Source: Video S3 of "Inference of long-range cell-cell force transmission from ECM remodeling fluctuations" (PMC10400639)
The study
The authors embed cells in 3D fibrin gels, film the cells and the surrounding matrix by confocal microscopy, and develop a computational method that uses changes in the matrix over time to ask whether neighbouring cells communicate mechanically through it.

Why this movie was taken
It shows a single untreated mouse 3T3 fibroblast, analysed as a cell without a communication partner, for comparison with movies of cell pairs. Green is GFP-actin, marking the cell; grey is fibrin made from Alexa Fluor 546-labelled fibrinogen, whose brightness is used as a proxy for fibre density. There is one panel, a side view: an average-intensity projection through a slab about 15 µm thick, with the microscope's axial direction (Z') pointing up, as the arrow shows. Frames are 21 min apart; the printed clock runs from 0 to 504 min. Imaging in this study began roughly 30 min after the experiment was set up. Scale bar 15 µm.

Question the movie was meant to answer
What happens, if anything, to the fibrin around a single fibroblast over time, and where?

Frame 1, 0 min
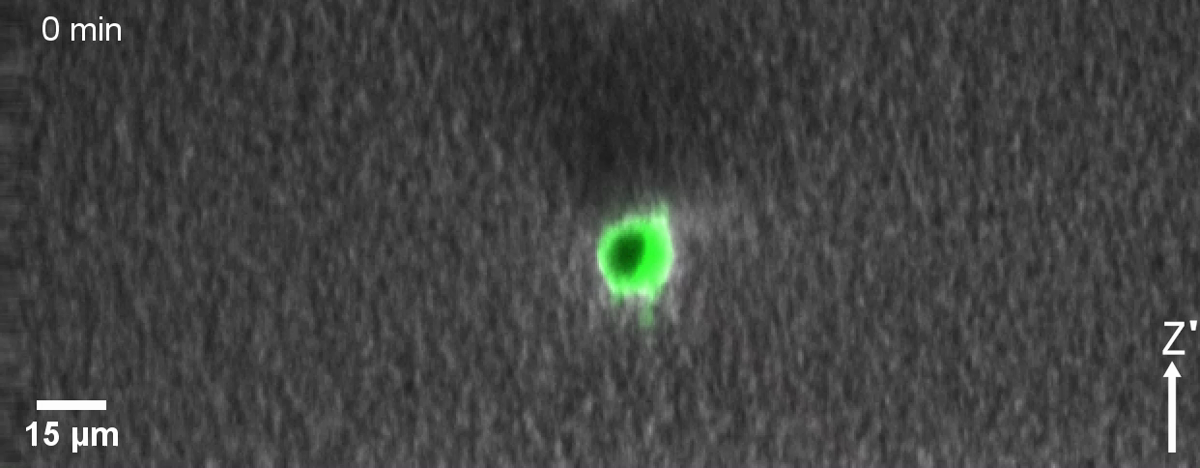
A single 3T3 fibroblast sits in a fibrin gel, a mesh of thin fibres like a provisional wound clot. Fibroblasts typically grip fibrin through integrins, push out actin-driven protrusions and pull with actomyosin. Fibrin fibres buckle under compression and stiffen under tension, so in other work pulling draws fibres inward, densifies the gel at the cell edge and can send tension many cell diameters away. With no partner cell, this movie asks how far, and in which directions, one fibroblast remodels fibrin by itself.

About half an hour after set-up, the cell is still mostly round, roughly 17 µm across, and has only begun to spread. GFP-actin fills the cytoplasm around a dim, off-centre region, probably the nucleus. Short actin-containing protrusions reach out at an upper corner and from the underside, so the cell is already probing the matrix. The cell already wears a shell of dense fibrin: within about 6 µm of its sides and underside the fibrin signal is roughly 1.4 to 1.5 times that of gel at the same height, higher still right at the edge, and a fainter patch extends beside the upper protrusion. This shell may be early pulling, or fibrin that gathered or was displaced around the cell as the gel set. The darker fibrin above the cell could be sparse matrix, but its column-like position along Z' makes optical shadowing by the cell likely. This frame is therefore not an undeformed gel, and contraction can only be judged from later change.

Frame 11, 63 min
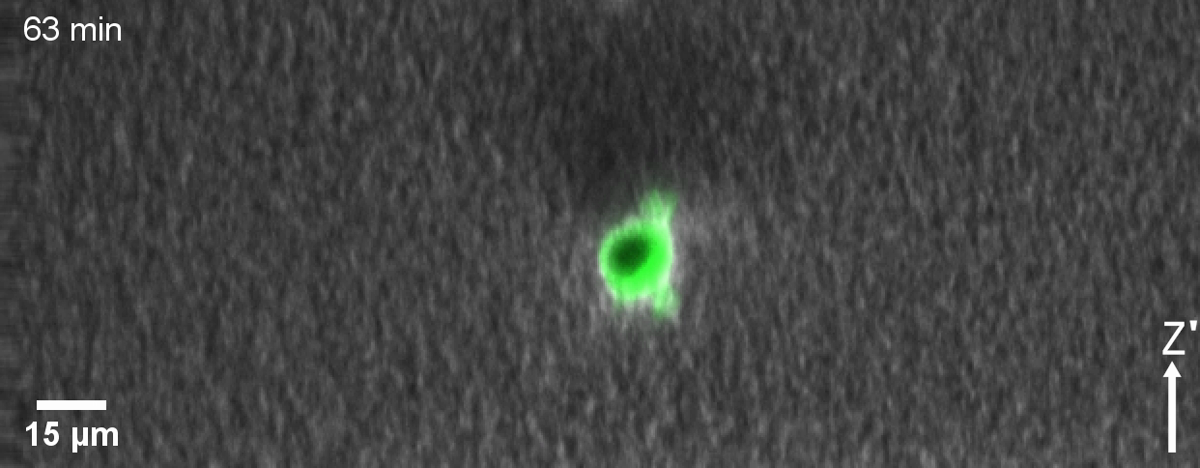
The fibroblast is testing its surroundings with short-lived protrusions, still without clearly reshaping the gel. It withdrew the first underside protrusion within 21 min while extending the one at its upper corner. That upper site stayed active, changing from forked to narrow to broad, and by 63 min the cell had pushed out a new protrusion on the lower side of the same flank. The cell body hardly moved, so this is spreading rather than migration.

Such turnover probably reflects actin polymerisation pushing the membrane out, with protrusions lasting where integrins grip fibrin and retracting where they do not. In collagen gels, ocular fibroblasts likewise extend and retract processes on the spot for hours without migrating (PMC2764386). The repeatedly used upper site may have a firmer hold, though adhesions are not labelled.

The dense fibrin shell around the cell shows no convincing further gain, and the faint patch beside the upper protrusion persists without clear growth. Any new traction is still too weak or too local to register as higher fibre density, although small fibre displacements could go unseen.

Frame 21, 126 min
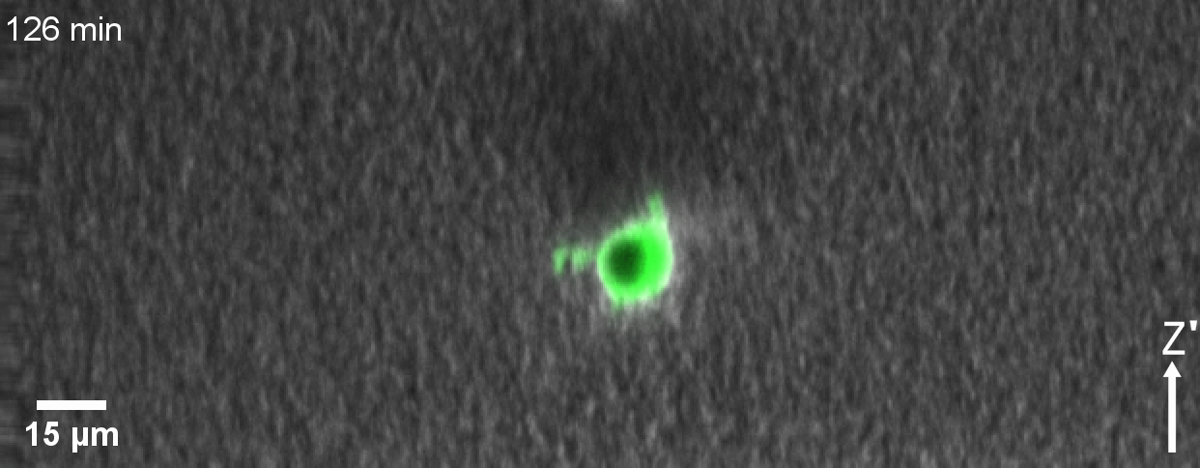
The fibroblast is still sampling the gel, but it has now reached out from a new side. By 84 min it had withdrawn the lower-flank protrusion, while the upper one narrowed, thickened and narrowed again without disappearing. Between 105 and 126 min the cell extended a thin process from the opposite side, about 10 µm long, so it grew at an average of at least 0.5 µm/min, a rate that actin polymerisation can readily support. Its beaded GFP-actin probably reflects uneven thickness, or a process threading between fibres with stretches too thin to detect.

The persistent upper site strengthens the idea of a firmer hold there. The two protrusions could give the cell opposing anchors, but the newer one has yet to prove stable. The cell body stays rounded and in place.

The fibrin shell beside the upper protrusion and along the underside persists without clear growth. On the new side the fibrin signal rises by about a fifth only within the process's own outline, which could be a few gripped fibres or GFP leaking into the fibrin channel; the surrounding gel gains nothing. Reaching out therefore comes before any clear densification on that side. GFP-positive specks flickered at the upper edge of the field at 84 and 105 min, so something else expressing GFP may lie above.

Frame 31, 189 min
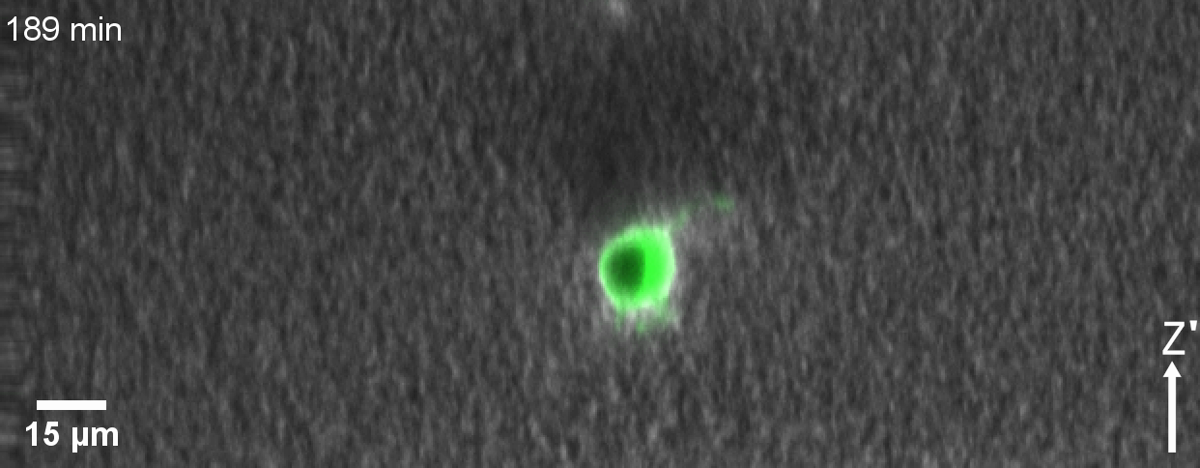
The fibroblast has dropped one direction of reach and lengthened another. It withdrew the side process by 147 min, within 21 min of its full extension, which weakens my suggestion of two opposing anchors: that process probably never gained a lasting grip. The upper protrusion stayed narrow, tilted outward by 168 min with an actin-rich tip, and by 189 min had become a thin, patchy process about 15 µm long. Its tip advanced roughly 9 µm in the last interval, still compatible with actin-driven growth. It may be following fibres, although replacement by a new process from the same site is possible.

Underneath, a small spike persisted and by 189 min the cell had added several short neighbours, so probing now also spreads along the lower edge. The body remains round and almost stationary relative to the gel; it sank about 1 µm, and the fibrin at its height sank by a similar amount.

As the upper process tilted outward, fibrin beside it grew modestly brighter, by about 10% out to roughly 12 µm from the cell at 168 and 189 min. This is where pulling by the process would gather fibres. Fibrin along the underside is perhaps slightly brighter, but no dense band follows the long process to its tip, so the cell still explores farther than it compacts.

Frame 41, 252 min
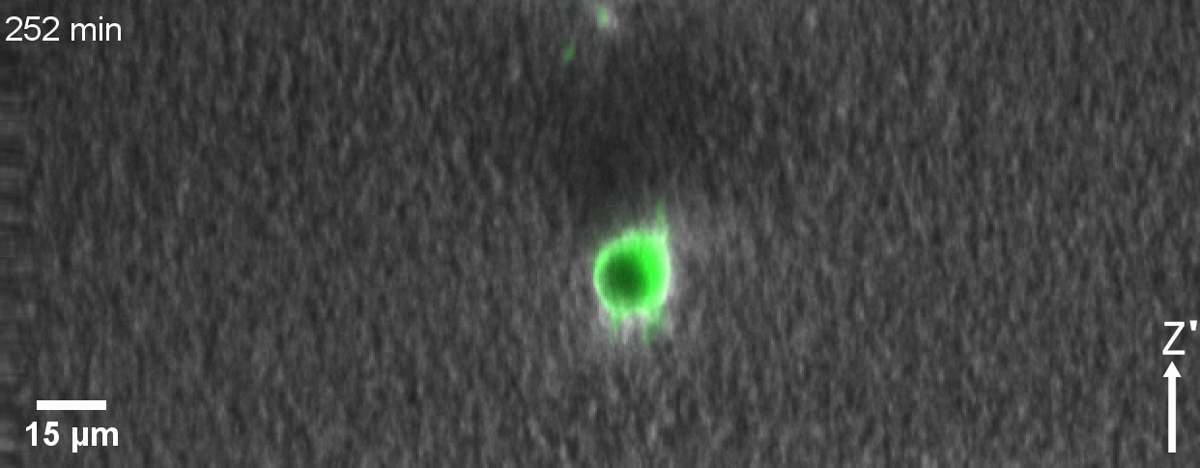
The fibroblast is concentrating its reach on two sides, above and below, and the fibrin beneath it is now becoming denser. It withdrew the long upper process by 210 min, within 21 min of its full extension, so length again did not mean lasting grip. The same corner kept producing shorter protrusions, which spread along the top of the cell by 231 min and narrowed to one spike by 252 min. Underneath, several spikes resolved by 210 min into two protrusions that persisted, reaching about 6 µm. Integrin adhesions pulled by actomyosin may be stabilising them.

Between 189 and 252 min the fibrin within about 6 µm of the underside, especially between the two protrusions, rose from roughly 1.4–1.5 to 1.7 times the surrounding gel. This is the clearest local compaction so far and fits pulling by these contacts. The upper flank faded back to about its earlier level once the long process was gone. No dense band extends outward.

The body stays round. It has sunk almost 4 µm since the start, as has the fibrin at its height, while gel higher up has sunk more and gel lower down less. The whole gel is therefore compressing along Z' and carrying the cell. Small GFP-positive spots about 50 µm above could be debris or part of another cell carried into view, so isolation is not certain.

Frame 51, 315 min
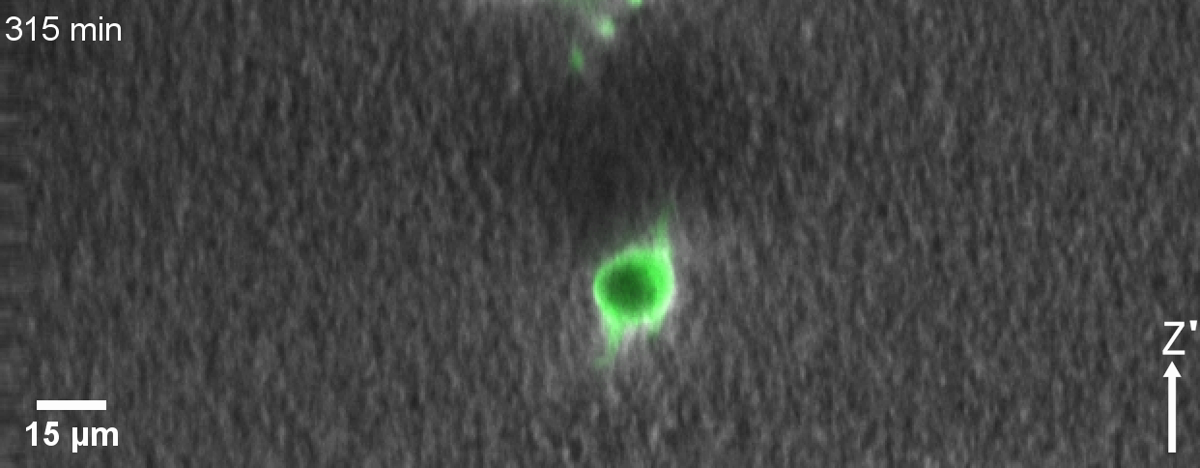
The fibroblast is becoming more polar, drawn out between an upper and a lower process. My claim that both lower protrusions were durable was premature: the cell withdrew one by 273 min, regrew it thicker from about the same place by 294 min, and extended it to roughly 10 µm with a bent tip by 315 min. The other lower protrusion shortened but stayed. The upper corner broadened, then narrowed into a process about as long as the lower one. Their wide bases and the more angular body fit actomyosin pulling against opposing anchors, although growth alone could produce this shape.

Fibrin stayed bright under the cell even while the lower protrusion was absent, suggesting compaction that outlasts individual contacts; it remains local and modest.

The body sank about 3 µm, and roughly 2 µm of that matches fibrin at the same height far to either side, so gel settling explains most of it; the rest could be a pull from the lower process or its widened base. Gel near the top of the field sank about 3 µm. Another GFP-positive spot enters there, making a neighbouring cell more plausible, though settling may simply have brought it into view.

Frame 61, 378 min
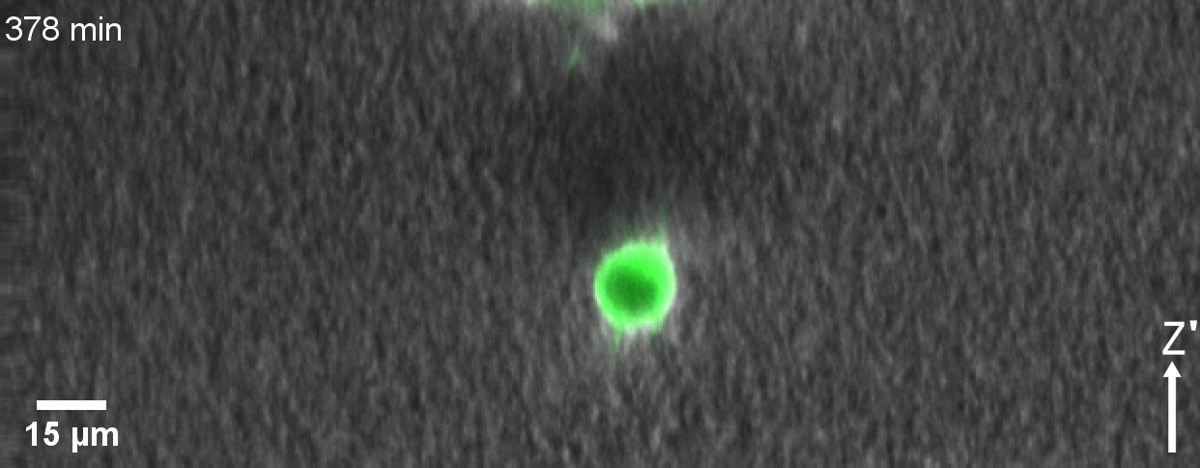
The fibroblast makes its longest reach yet, then gives up much of its elongated shape. By 336 min its lower process had thinned and straightened, with an isolated GFP-actin spot beyond it, about 22 µm below the body. If that spot is the tip, it advanced roughly 0.6 µm/min, still within reach of actin polymerisation. By 357 min the cell had withdrawn to a spike of about 7 µm, perhaps because adhesions slipped or the tip never gripped, while the upper process thinned more gradually. A very faint GFP-actin streak lingered where the tip had been and was gone by 378 min, so the end of the process may have been left behind briefly rather than pulled straight back.

The polarity I described at 315 min was therefore transient. The body is rounder and brighter by 378 min, consistent with cytoplasm returning from the processes, although more of the cell lying within the projected slab could also brighten it.

Fibrin stays modestly bright beneath the cell and beside its upper flank, but the underside has slipped from its peak of about 1.7 to 1.5 times the surrounding gel, and no dense track marks the withdrawn process. Part of the compaction may have been held by active pulling and released as the cell rounded. GFP-positive material now spreads along the top edge beside bright fibrin, strengthening the case for a neighbour there.

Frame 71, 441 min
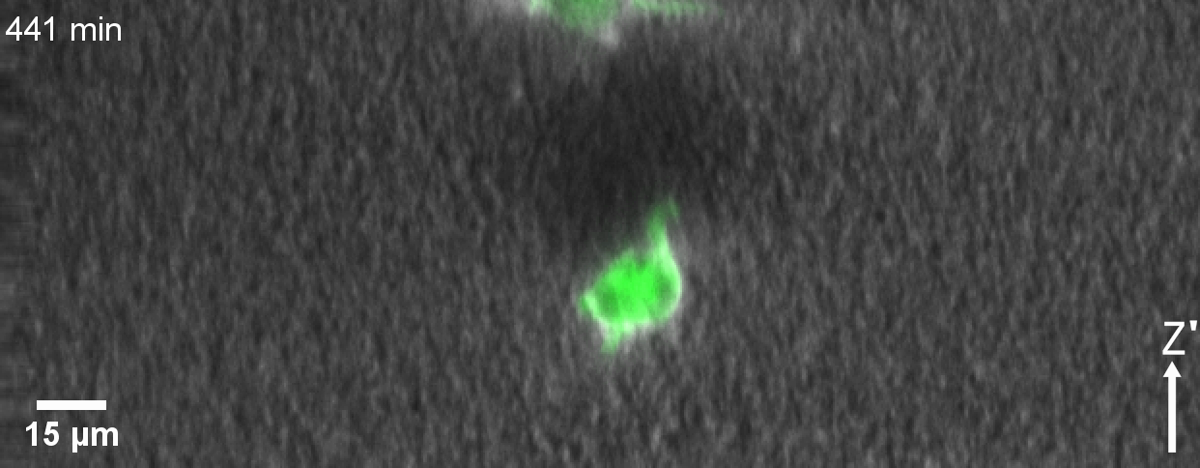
The fibroblast has probably divided, or is finishing division, and is already gripping the gel again. At 378 min it was round with one large dim nucleus. By 399 min GFP-actin had filled most of that region, as expected when the nuclear envelope breaks down. Two dim areas then appeared on opposite sides by 420 min, about 9 µm apart, and lay about 12 µm apart by 441 min, with a notch above and strong GFP-actin between them. These fit separating chromosomes, then daughter nuclei flanking a cleavage zone, although DNA is unlabelled and complete separation is not visible. The withdrawal and rounding I attributed to failed grip were therefore more likely entry into mitosis.

Between 420 and 441 min, one presumptive daughter extended a thick upper process of about 11 µm from the old corner, while the other protruded sideways and below. Thin processes kept there through rounding may have guided re-spreading. Fibrin stayed about 1.5 times the surrounding gel beside the flank and beneath, so its compaction outlasted rounding without growing. GFP-positive material above now looks like a cell body with side processes, so a neighbour is very likely; the settling gel is helping to carry it into view, so its larger area need not mean growth.

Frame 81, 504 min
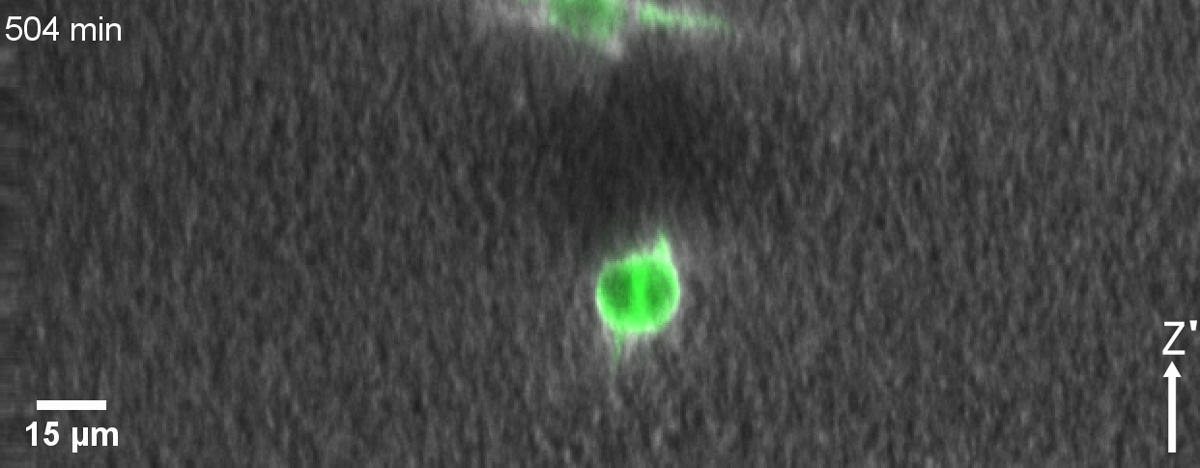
The dividing fibroblast has paused its renewed spreading and is rebuilding two nuclei inside one compact, rounded outline. By 462 min the side protrusion was gone and the upper process had begun shortening, so the re-spreading I described at 441 min did not last. The two dim areas grew larger and sharper through 504 min, as expected if nuclear envelopes had reformed and chromatin was decondensing, while moving from about 13 to 9 µm apart. A GFP-actin-rich strip between them narrowed. It could be cortex where two daughters press together, or shared cytoplasm in a binucleate cell after failed cytokinesis; with no clear cleft and no membrane marker, both remain open.

The upper process persists as a short spike, and a thin lower process regrew by 483 min to about 8 µm, so old contact sites are reused. Fibrin stays modestly dense at their bases and underneath, with no visible band reaching outward. Compaction around this cell is therefore local, although the probable neighbour above, now showing a longer side process, makes it an imperfect solitary control.

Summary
A fibroblast remodels fibrin by extending actin-rich protrusions, gripping fibres through integrins and pulling with actomyosin; this mechanism is known from other work, since adhesions and forces are unlabelled here. From 0 to 357 min this cell mostly probed. Its side process (105–126 min), long upper process (189 min) and long lower reach (336 min) were each lost or much shortened within 21 min, while the upper corner and underside were reused repeatedly. Fibroblasts in collagen also extend and retract on the spot without migrating (PMC2764386). The cell became drawn out between upper and lower processes near 315 min, then rounded by 378 min. It probably entered mitosis: the dim nuclear region filled with GFP-actin at 399 min, two dim areas appeared by 420 min, and they sharpened by 504 min as presumptive nuclei within one rounded outline. A dense fibrin shell surrounded the cell from the first frame. The body sank about 8 µm overall, and fibrin at the same height sank by almost the same amount, so the gel carried it. A probable second cell lies above: GFP specks appeared at the upper edge at 84 min, and a cell body with side processes was in view by 441 min.

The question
Largely answered. Fibrin is already about 1.4–1.5 times background within 6 µm of the cell's sides and underside at 0 min, and later changes are small, local and partly reversible. Beside the upper flank it brightened by about 10% at 168–210 min, with the long upper process, then faded. Beneath the cell it rose to about 1.7 times background at 252 min, with two lower protrusions, and returned to about 1.5 by 378 min as the cell rounded. On the side facing away from the upper corner the shell weakened. No dense band extends outward, even beside the long processes at 189 and 336 min; in the paper's movie of a band-forming pair, fibrin midway between the cells brightens by about half within 255 min. The largest fibrin movement is not local: the whole gel compresses along Z', sinking about 13 µm near the top of the field and 3 µm near the bottom, including far to either side. The dark column above is probably shadowing, since cells in the paper's other movies have it too, so density there is unreliable. Averaging through the slab could hide thin bands, and brightness does not measure tension. Probable division and a neighbour make this an imperfect solitary control.

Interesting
1. The cell probably divided nuclei without visibly separating. The strip at 504 min could be two pressed daughter cortices or shared cytoplasm. Nuclear division is likely; failed cytokinesis is uncertain. DNA and membrane labels with longer, faster filming would decide.

2. Thin processes remain above and below the rounded cell at 378 min, and both regions carry processes at 504 min. They may be retraction fibres that preserve adhesion sites and guide re-spreading. Confidence is moderate for reuse, low for mechanism. Labelling active integrin and cutting the fibres by laser before division would test it.

3. Fibrin beneath the cell densified while lower protrusions were active and fell back towards its starting level as the cell rounded. Part of the compaction may be elastic and held by ongoing contraction, with mitotic rounding releasing it. Confidence is low to moderate: this is one cell, and its outline changed too. Myosin inhibition at peak density, with fibre tracking corrected for gel settling, would test it. Settling also moves both a cell and its fibrin, so any fixed measuring window would record false change.

